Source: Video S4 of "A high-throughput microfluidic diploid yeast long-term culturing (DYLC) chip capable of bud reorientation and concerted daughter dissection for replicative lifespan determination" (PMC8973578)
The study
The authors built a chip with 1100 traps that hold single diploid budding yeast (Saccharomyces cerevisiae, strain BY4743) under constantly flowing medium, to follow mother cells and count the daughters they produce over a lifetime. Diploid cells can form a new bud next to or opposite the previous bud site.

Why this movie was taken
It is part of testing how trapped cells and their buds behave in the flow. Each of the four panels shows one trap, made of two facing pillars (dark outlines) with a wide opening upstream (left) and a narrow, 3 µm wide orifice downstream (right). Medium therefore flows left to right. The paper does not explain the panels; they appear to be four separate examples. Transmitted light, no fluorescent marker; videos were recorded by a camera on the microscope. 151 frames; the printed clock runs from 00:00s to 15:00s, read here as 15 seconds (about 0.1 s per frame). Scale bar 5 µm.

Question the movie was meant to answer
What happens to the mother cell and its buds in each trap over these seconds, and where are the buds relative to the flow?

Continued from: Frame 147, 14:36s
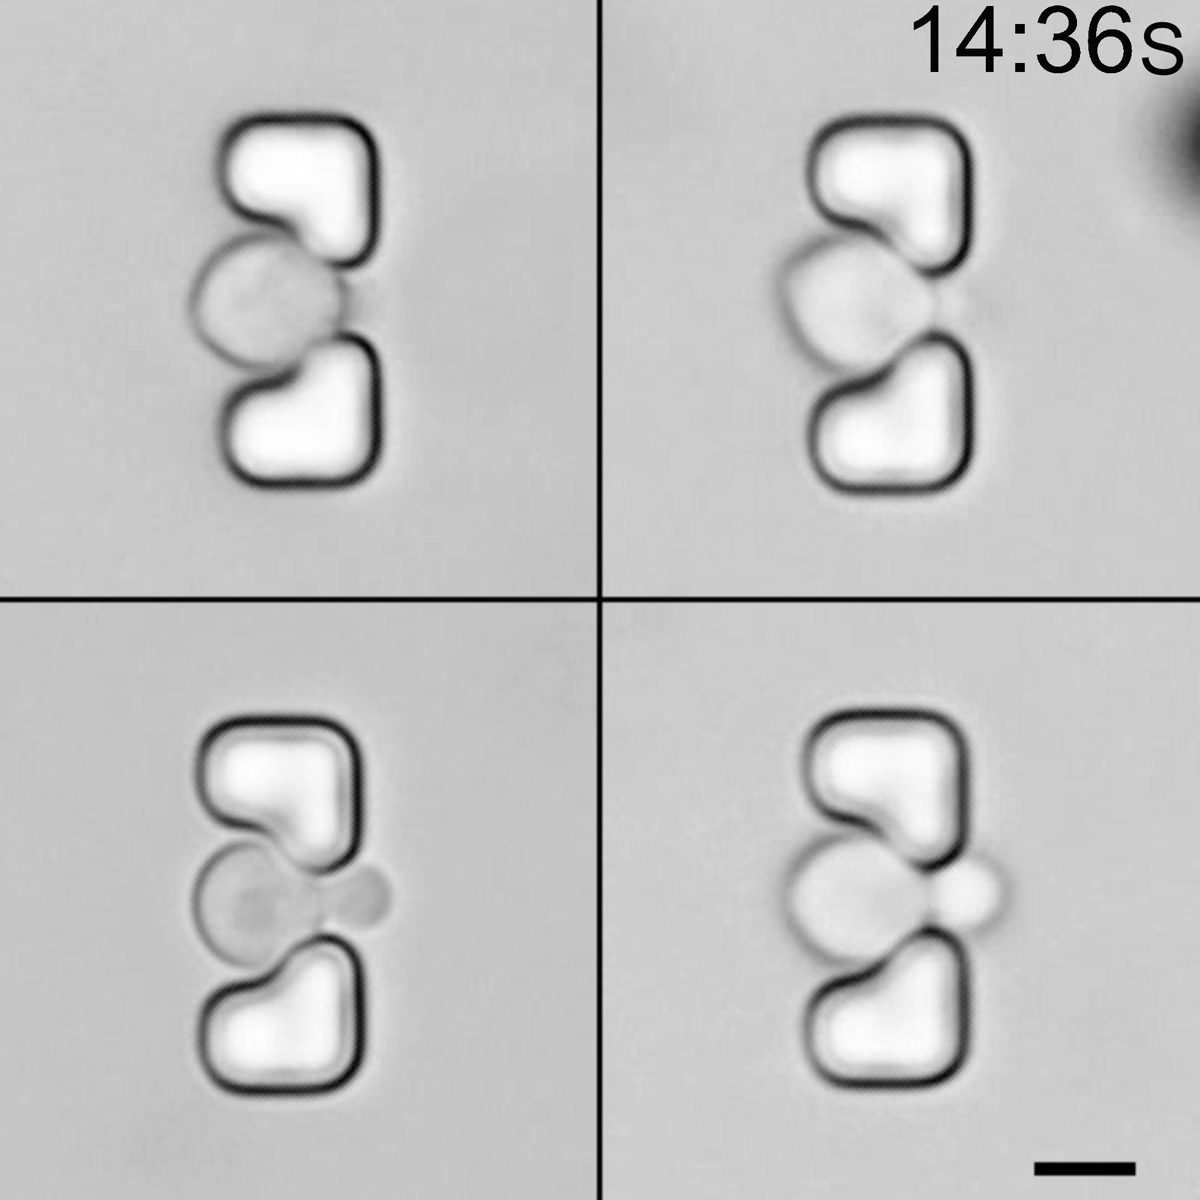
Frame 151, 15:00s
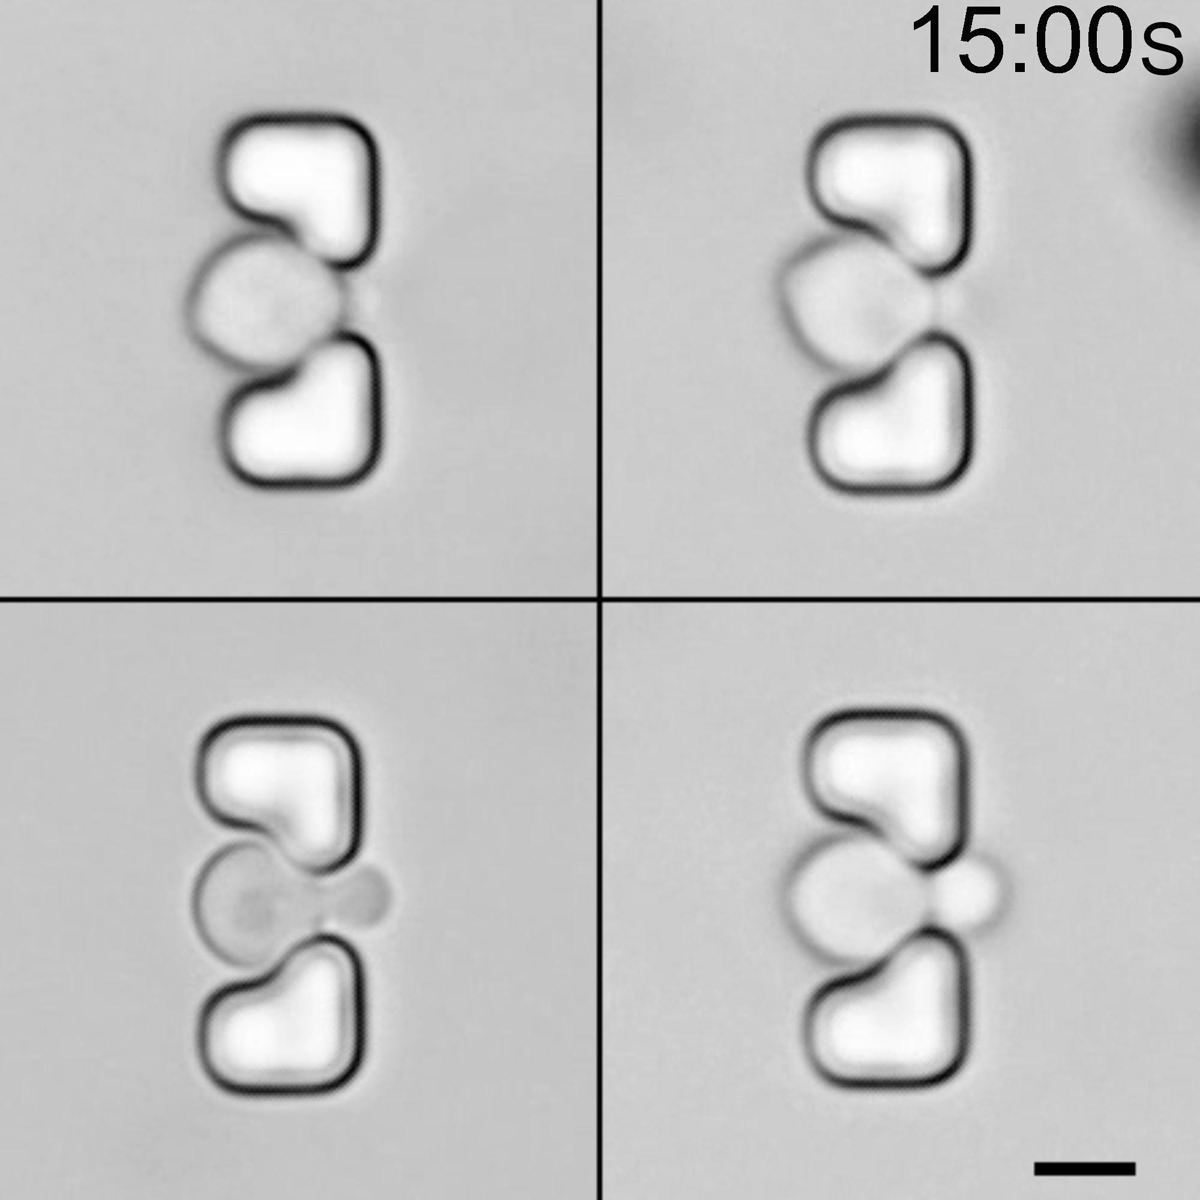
The upper-left mother is still swaying, and her pose changes from one frame to the next rather than drifting one way. Her bud is bright and she is round just after 14:36, then she turns blunt-pointed and the bud fades, and at the end the bud is visible again. Such quick reversals fit a small bud jostled by the flow, not budding. The upper-right bud also brightens and fades from frame to frame while its mother keeps her outline.

Both lower buds remain attached downstream, in line with the flow, fixed and no larger.

From just after 05:00, then, mothers stay trapped and every bud seems to lie downstream, where drag pulls along the neck rather than bending it: two large enough to fill the orifice and stay fixed, two smaller ones free to sway. Before that, the same buds probably lay upstream or over the mothers while the old daughters occupied the orifices. The release of those daughters falls between frames, so the movie shows its outcome but not how each link broke or how far septum digestion had gone.

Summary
The movie most likely shows flow removing four daughters and then turning the mothers until their new buds point downstream. From 00:00 to 04:42 every mother stays seated, tapering toward a large downstream daughter probably tethered by residual septum. Three carry a small upstream bud, and a bright disc over the lower-left mother is probably her bud, out of focus. At 04:48 the lower-left daughter shifts.

At 05:00 all four daughters are gone. Each trap keeps a bud matching the earlier one, now downstream in three. In the upper-right trap a faint trace remains upstream for one frame, and at 05:06 the bud sits in the orifice. Four releases in one frame suggest the clips were lined up at release.

To 15:00 all mothers remain trapped. The two buds about 3 µm wide stay fixed; the two about 1.5 µm wide sway, the upper-left one increasingly. None measurably grows, as expected in 15 seconds.

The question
The movie largely answers it. Retention is clear: every trap stays occupied throughout. Bud position is clear before release (00:00–04:54): large daughters downstream, small buds upstream or over the mother. Afterwards (05:06–15:00) both lower buds clearly point downstream, and the upper mothers' pale, swaying downstream spots are probably their small buds.

The likely answer is that drag removes the old daughter, and the freed mother rotates until drag on the new bud holds it in the orifice. This rests on matching buds before and after and on the upper-right intermediate. The same sequence is reported in another trap chip (PMC8579017). No daughter is seen leaving, so what finally broke each link remains unknown, and a gap in the recording at 05:00 cannot be fully excluded. Faster imaging of untrimmed clips would settle both.

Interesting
1. Mothers rebud before their previous daughters leave: clearly in three traps, probably in the fourth. The lower-left daughter appears to carry her own bud as well. Wall separation may therefore lag behind the next cycle, as also reported elsewhere (PMC8579017). I am confident of three of the buds, less so that division is complete. Test with a septin or membrane reporter, calcofluor staining, and *cts1* or *ace2* mutants, which separate poorly.

2. The lower-left daughter shifts by 0.2–0.3 µm two frames, about 0.2 s, before she is gone. Part of her septum may have failed first, leaving a hinge. Confidence is low, because this is one cell and a flow disturbance could do it. Test with high-speed imaging of labelled chitin at several flow rates.

3. Bud size may decide whether orientation locks. The buds that fill the 3 µm orifice stay fixed, while the smaller ones sway, and a companion movie likewise shows a smaller bud swaying and a larger one fixed. Yet the upper-left bud sways more over ten seconds without visibly growing, so seating or local flow must matter too. Confidence is moderate for size, low for the cause of the increase. Test by measuring sway against bud size across many traps and orifice widths, with focal stacks and fluorescent bud scars to track the poles.

